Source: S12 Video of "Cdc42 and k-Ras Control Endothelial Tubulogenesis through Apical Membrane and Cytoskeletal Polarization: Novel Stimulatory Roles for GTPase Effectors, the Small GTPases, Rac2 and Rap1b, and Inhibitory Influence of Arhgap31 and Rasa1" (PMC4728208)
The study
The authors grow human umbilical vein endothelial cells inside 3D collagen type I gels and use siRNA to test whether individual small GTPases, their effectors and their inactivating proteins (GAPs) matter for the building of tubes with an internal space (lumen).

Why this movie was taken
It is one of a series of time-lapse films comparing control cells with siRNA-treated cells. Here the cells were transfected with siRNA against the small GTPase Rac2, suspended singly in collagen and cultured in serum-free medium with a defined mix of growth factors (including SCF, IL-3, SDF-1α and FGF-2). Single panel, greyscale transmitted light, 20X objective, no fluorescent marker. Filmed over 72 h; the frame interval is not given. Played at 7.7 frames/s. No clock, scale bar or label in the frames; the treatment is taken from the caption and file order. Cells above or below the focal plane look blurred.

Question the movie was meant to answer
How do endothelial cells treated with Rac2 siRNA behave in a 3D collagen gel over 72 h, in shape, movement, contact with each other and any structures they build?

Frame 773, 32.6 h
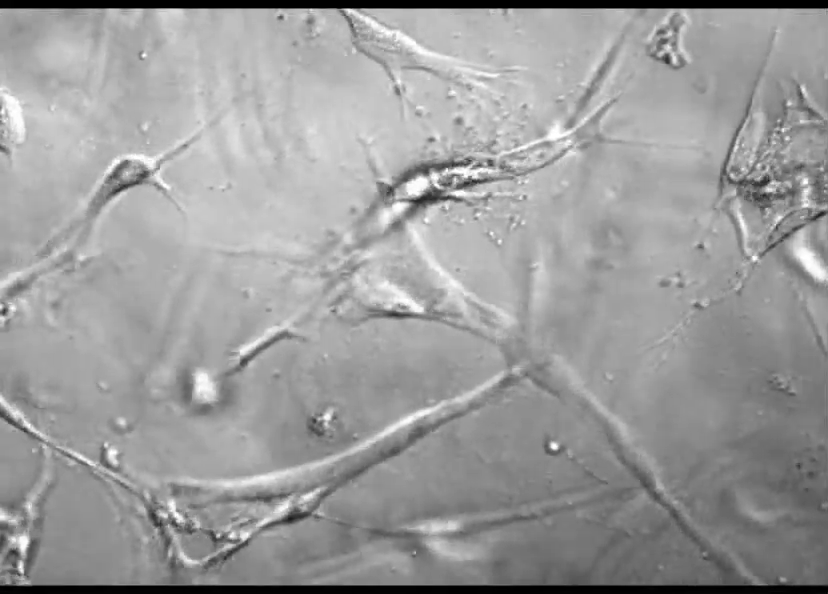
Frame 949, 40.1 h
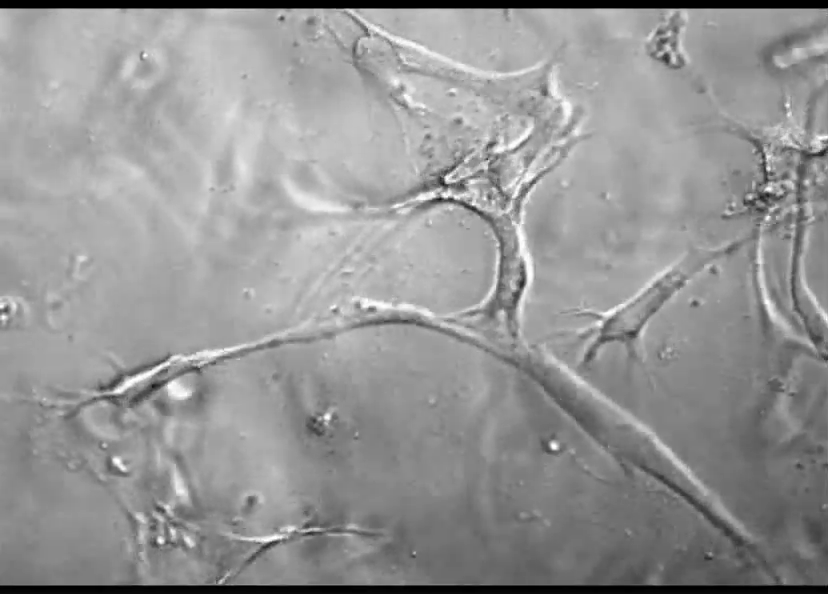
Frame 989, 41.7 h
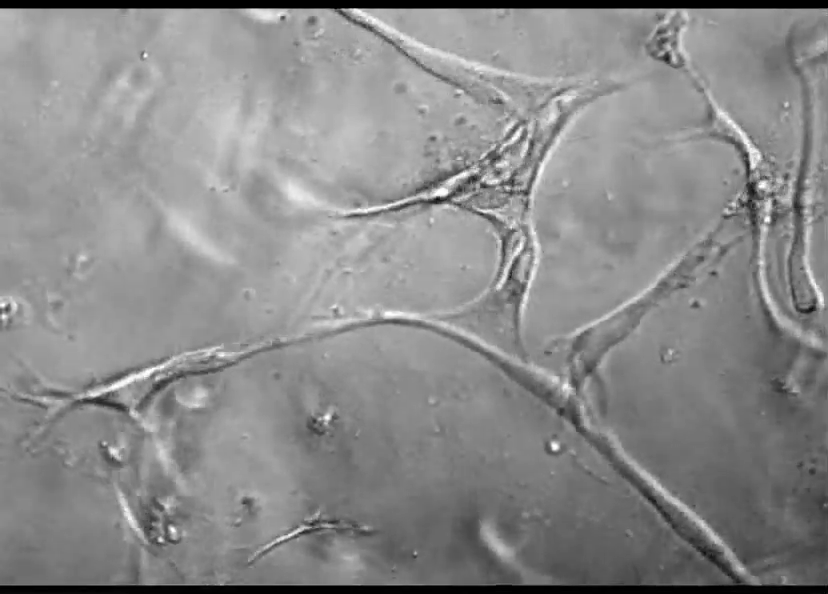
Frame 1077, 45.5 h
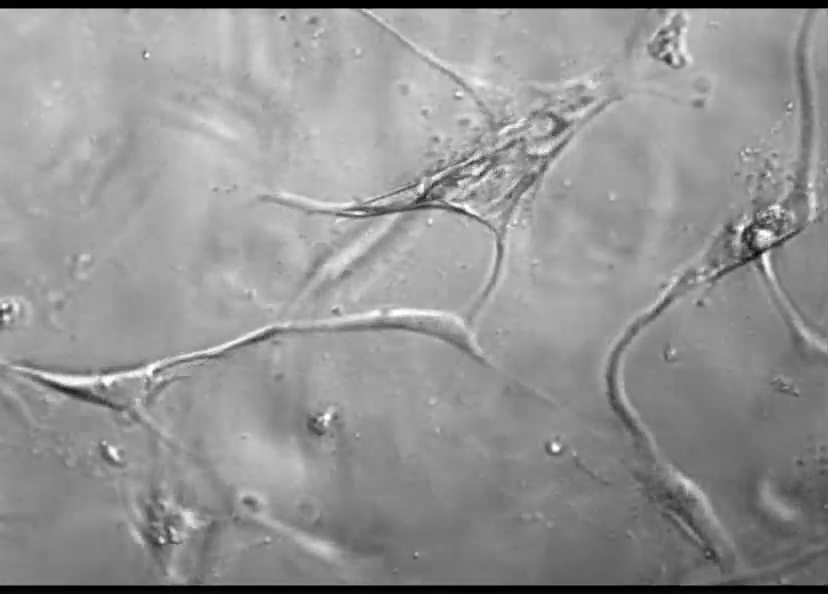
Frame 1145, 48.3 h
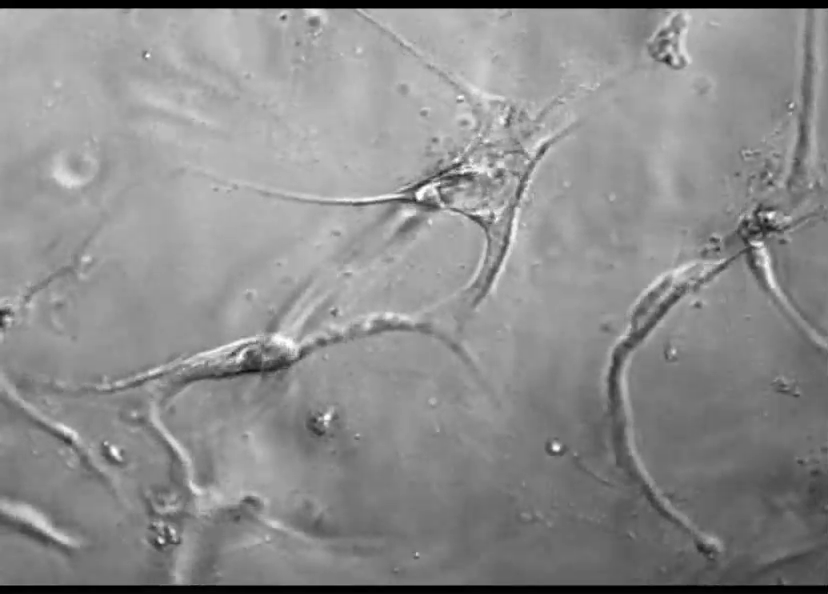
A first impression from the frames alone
One path through the gel is emptied and refilled several times over about 40 h. Frames: cells and processes fill this line at 32.6-37.0 h. They leave it as faint parallel lines by about 40 h, and a new process follows it from 44.2 h. By 47.3 h the path is occupied. A thick body fills it at 55.1-57.6 h, and its upper part is empty again at 59.6 h. It is refilled by 63.8 h and forms the left arm at 72 h. Established: endothelial cells can cut tunnels in collagen with MT1-MMP, and other cells can migrate in them. Inference: the matrix may hold a lasting memory of the route that decides where branches return even though cell-cell links do not last. Aligned collagen or thin residual tethers are alternatives, and refilling may partly be a cell returning along its own trail.

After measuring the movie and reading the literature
Cells re-enter a channel left in collagen
In a collagen gel, a blood-vessel cell withdrew and left two parallel lines like the walls of a narrow channel, and cell bodies later filled the same line three more times, which fits the matrix tunnels already known for these cells and is also seen in a control movie.

The cause, a collagen-free tunnel cut by protease, cannot be tested in this unlabelled film. What can be seen is one route that endothelial cells filled once and re-filled three times. Only one of the three re-fillings followed a clean emptying with visible walls.

A fixed line was measured in every decoded frame. Its occupancy score was 1.4-2.3 before use, about 16-20 at 34-38 h, 2.7-4.1 at 39-44 h, then high again near 45-47, 54-58 and 60-64 h. A rise at 68 h lies to one side and is not counted. Drift was under a pixel and no frames repeat.

The informative moment is frames 907-931: the body withdraws with a blunt end and leaves two parallel lines. Averages show them to about frame 1012, fading by 1045, and not before the first filling. The next body enters from the apex along them.

Several facts cut against the first account. The first body was tilted and pivoted onto the line. The path was not cleanly empty at 47-53 h. The 54-59 h event looks like one body going up and down. The final arm shares only the lower route. An apparent earlier visit at 18-20 h left no walls.

Similar channels, one each, were seen in control S14 and, less clearly, in S11, so there is no evidence that this depends on Rac2. Across the fields, old lines were re-used more than nearby quiet lines in four of four movies: 0.41 vs 0.27 (S12), 0.13 vs 0.02 (S1), 0.52 vs 0.19 (S14), 0.52 vs 0.27 (S11). S14 fails at a stricter threshold and S1 has few blocks. Return in the same direction was clear in only two of four movies, S12 and S11, and old sites in S12 were often re-entered at right angles too (0.32 vs 0.41). Nearness to cells therefore explains part of the effect.

Re-use of a vascular guidance tunnel is the likeliest reading, about 0.65; a thin remaining cell sleeve is the main rival. The source paper describes such tunnels in general, and its Rac2 figure gives only 72 h endpoints. The nearest opened paper, PMC9441561, says endothelial cells migrate and remodel in existing tunnels. The primary 2009 study could not be read. What is left as new is a live example, not a mechanism.

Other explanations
1. A thin cell process or collapsed tube stays in the route. For: paired lines persist through much of the empty interval; a thin process or walls remain at 47-53 h. Against: the body withdraws with a blunt end and leaves two lines rather than one thread. About 0.15; not excluded, and it can coexist with a tunnel.

2. Aligned or dense collagen without a void. For: transmitted light cannot tell this from a wall; walls fade. Against: body-wide blunt plugs between two spaced walls. About 0.1.

3. Geometry: a stable apex and a lower-left cluster are joined by the shortest line, and old sites are simply near cells. For: re-entry often starts at the apex; the 72 h arm shifts with the apex; right-angle re-occupation is also common. Against: nearby quiet never-used lines are used less. About 0.1 as the whole cause, and probably a partial one.

4. The same body shuttles. Supported for 54-59 h; it concerns who returns and does not exclude a tunnel. Cell identity was not tracked.

5. Drift, duplicated frames or focus. Drift and duplicates rejected. Movement out of focus may exaggerate some brightness changes.

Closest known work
Nearest opened: PMC9441561 (passages). It states that endothelial cells make vascular guidance tunnels with MT1-MMP and that, once formed, cells and tube networks can migrate and remodel in them without MT1-MMP, citing Stratman 2009. Same: cells moving in their own matrix spaces in 3D gels. Left as new: one route followed live through one filling and three re-fillings in a Rac2-siRNA culture, and a field-wide re-use estimate in four movies. This adds an example, not a mechanism.

Stratman 2009 (PMC2714200): the primary source; not in the open collection, unread, so it may already show such a route.

PMC3877341 (passages opened): tunnels in fibrin holding endothelial cells and pericytes, fixed images.

PMC6863948 (passages opened): in cornea, empty basement-membrane sleeves were not re-used after 30 days of regression; it cites a tumour study where they were re-used after a short one. In vivo sleeves, not collagen tunnels.

PMC8484481 (not opened, abstract): collagen fibres guide capillary regrowth in zebrafish fin.

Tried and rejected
Drift and duplicated frames: rejected. The route as the whole 72 h left arm: rejected, only the lower part coincides. The 68 h rise as a fourth re-filling: withdrawn, the signal is off the line. A Rac2-specific effect: no evidence for it, since the control S14 and k-Ras S11 show similar channels, but with one movie per condition it cannot be tested. The +/-15 px along-line kymograph was too cluttered to count entries. Orientation match: not clear in S14, and too few events in S1. A tentative earlier visit at 18-20 h left no walls at frames 610-690, so not every visit leaves a lasting trace.

